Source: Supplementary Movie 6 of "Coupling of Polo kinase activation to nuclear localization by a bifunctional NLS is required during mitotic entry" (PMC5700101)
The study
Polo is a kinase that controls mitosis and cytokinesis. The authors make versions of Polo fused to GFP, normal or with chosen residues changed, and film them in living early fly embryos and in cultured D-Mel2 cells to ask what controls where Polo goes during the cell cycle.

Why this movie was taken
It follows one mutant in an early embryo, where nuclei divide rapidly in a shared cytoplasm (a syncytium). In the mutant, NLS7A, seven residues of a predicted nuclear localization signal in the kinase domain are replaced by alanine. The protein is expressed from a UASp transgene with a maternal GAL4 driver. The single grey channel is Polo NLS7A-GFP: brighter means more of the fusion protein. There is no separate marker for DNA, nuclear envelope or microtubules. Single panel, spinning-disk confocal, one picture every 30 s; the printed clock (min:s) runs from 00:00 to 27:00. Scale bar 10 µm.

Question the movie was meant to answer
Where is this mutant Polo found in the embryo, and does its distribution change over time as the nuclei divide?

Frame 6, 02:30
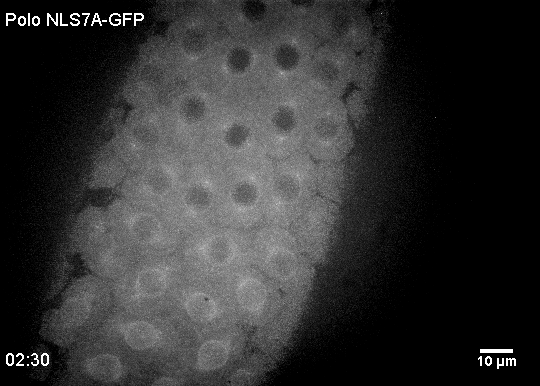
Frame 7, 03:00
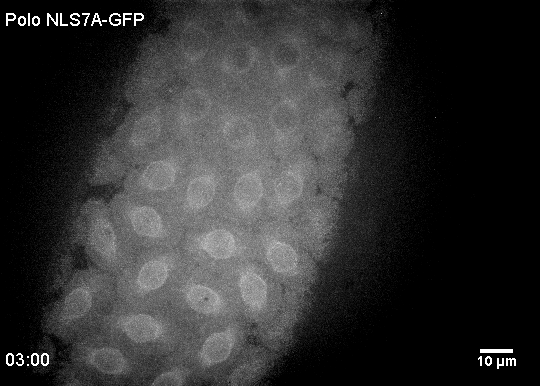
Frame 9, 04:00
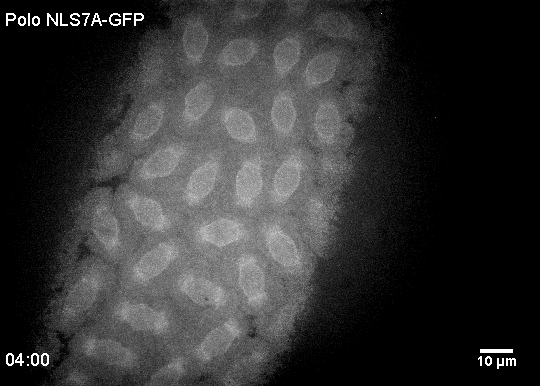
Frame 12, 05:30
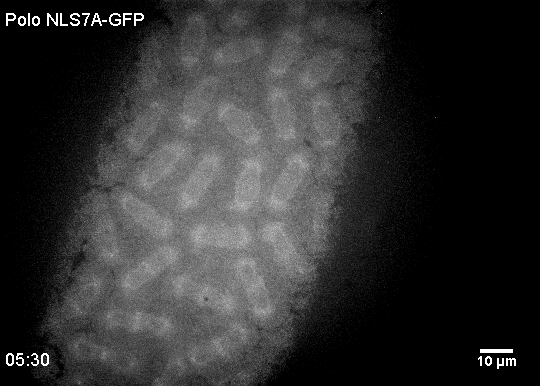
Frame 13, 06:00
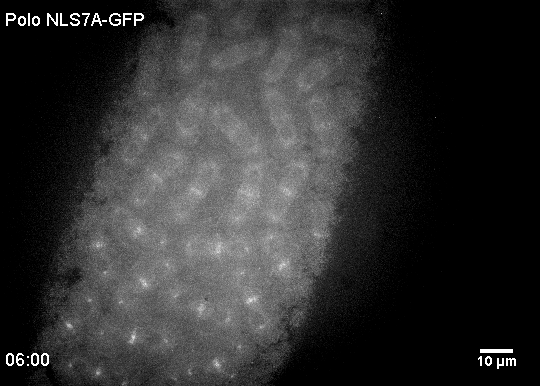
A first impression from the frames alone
No kinetochore-like dots form even after mutant Polo has flooded the spindle region. Seen: once the nuclear regions fill, their interiors stay smooth in both divisions, with specks no stronger than cytoplasmic noise. Later the same protein concentrates well on midzone bars. According to the notes, wild-type kinetochores are bright dots at this stage. Inference: access alone does not rescue kinetochore binding. Polo may have to be loaded onto centromeres inside the closed nucleus, the altered kinase-domain residues may be needed for docking or activation, or endogenous Polo may already occupy the sites. Which of these applies is not explained by lost import alone.

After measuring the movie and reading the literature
Mutant Polo makes no kinetochore dots in embryo
In one filmed fly embryo, Polo carrying a seven-residue change floods the spindle once the nuclear envelope opens but makes no visible kinetochore dots and also fades from the spindle poles, which the authors already report as unexplained and which does not happen in their cultured cells.

The main limit first: there is one NLS7A embryo, with no kinetochore or DNA marker, and the cause cannot be tested here.

In wild-type fly embryos Polo forms bright kinetochore dots, stays on spindle poles and later marks the midzone. The first reader saw that import-defective NLS7A fills the spindle region yet makes no dots. The pixels agree. With one cut-off, 0 of 83 NLS7A spindle views show a spot (31 distinct spindles, two divisions), against 80 of 80 in wild type and 76 of 78 in T182A. Artificial spots at 20% of local brightness are found in about nine spindles of ten; real dots are near 75-100%. At half that cut-off 10 of 83 NLS7A views pass, some in the same spindle in successive frames, so a weak signal in a few spindles stays possible.

The reader's inference is partly supported. Late access alone does not abolish dots: T182A does not build up in the prophase nucleus and still marks kinetochores when the nucleus opens. Of the reader's three options, loading inside the closed nucleus is argued against by T182A. Lack of activation is argued against by NLS7A's raised activity, its T182 phosphorylation in embryos and the dots of kinase-dead Polo. Endogenous Polo is also faced by the fusions that do bind.

The loss is wider than kinetochores. Sharp spots across the field fall from 52 to almost none as mitosis starts, in both cycles, and return at mitotic exit. Poles need no nuclear entry, so failed import does not account for that.

It is also narrower than a general docking failure, which was my first reading. In D-Mel2 metaphase cells the same NLS7A protein marks kinetochores and poles clearly (Supplementary Fig. 5a), and it is scored at centromeres at about envelope breakdown. The seven residues are therefore not generally required. What remains is an embryo-specific loss, from weak or slow docking, or from capture by membranes around the spindle. Slow docking fits one NLS7A cell but not the double mutants, which show dots by +3 min.

The source paper already reports the observation: NLS7A lies around the spindle "rather than on kinetochores and centrosomes, for unknown reasons" (Fig. 2e), after a reviewer asked. My searches found no later explanation, in open papers only. New here are only the counts, the detection limit and the embryo/cell contrast. It scores low as a discovery.

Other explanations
1. Capture by membranes or another partner around the spindle. For: bright rim and caps; the authors suggest membranes. Untested; about 25% as the main cause, overlapping with the best explanation.
2. Seven residues intrinsically required for kinetochore docking. Against: dots in D-Mel2 metaphase and centromere scoring at about envelope breakdown (Supplementary Fig. 4b). About 5%.
3. Loading must happen inside the closed nucleus. Against: T182A in embryo and NLS7A in cells. T182A is not an exact match: its prophase nucleus/cytoplasm ratio is about 1.1 against about 0.75 for NLS7A. About 5%.
4. Lack of activation. Against: NLS7A has 2.4 times wild-type activity, carries the T182 phosphate in embryos (Fig. 6e), and kinase-dead and T182A both mark kinetochores. About 2%.
5. Excess activity removes docking sites. Against: T182D is equally active and makes dots in embryos. About 3%.
6. Endogenous Polo fills the sites. Against as sole cause: the other fusions face it too, at similar levels (text; blot Fig. 6e). It could worsen weak docking. In Fig. 5 (endogenous Polo depleted in cells) dots are not resolved well enough to judge. About 8%.
7. Image quality, focus, display scaling. The NLS7A movie is noisier and black levels differ between files, but injected 20-30% spots are recovered and midzone bars and centrosomes are seen in the same file. A faint signal remains possible. About 3%.

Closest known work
PMC5700101 (source, opened): the nearest known result and the same observation, in words and Fig. 2e. Left as new here: the count, the detection limit, the T182A comparison, and the contrast between embryo and D-Mel2 cells taken from its own supplement.
PMC6119860 (opened, passages): review of the same model; the passages read do not discuss NLS7A missing from kinetochores.
PMC2263035 (opened, passages): human Plk1 makes its own centromere docking site on PBIP1 before mitosis; similar idea of pre-loading, different scaffold and organism.
PMC6828814 (search opening only): human PBD pocket mutants impair kinetochore binding; different domain.
PMC5686133 (search opening only): silkworm Plk1 loses centrosomes and kinetochores without SUMOylation; similar pattern, different cause.

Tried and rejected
Intrinsic docking defect (my first reading, put at 75%) was lowered after opening Supplementary Fig. 5, where NLS7A marks kinetochores in cells. A first segmentation split dense spindles and was replaced; the looser version caught fragments, so counts use a stricter size and shape filter, which leaves few or no spindles in frames 11, 12, 36 and 37. T182A frames 4 and 13 are contaminated by centrosomes inside the masks. Idea that the few NLS7A spots are edge effects of the dark speck: rejected, they lie far from it. Asymmetry in the aligned average was not interpreted because the field has a brightness gradient. A gain of 2 saturated the view.

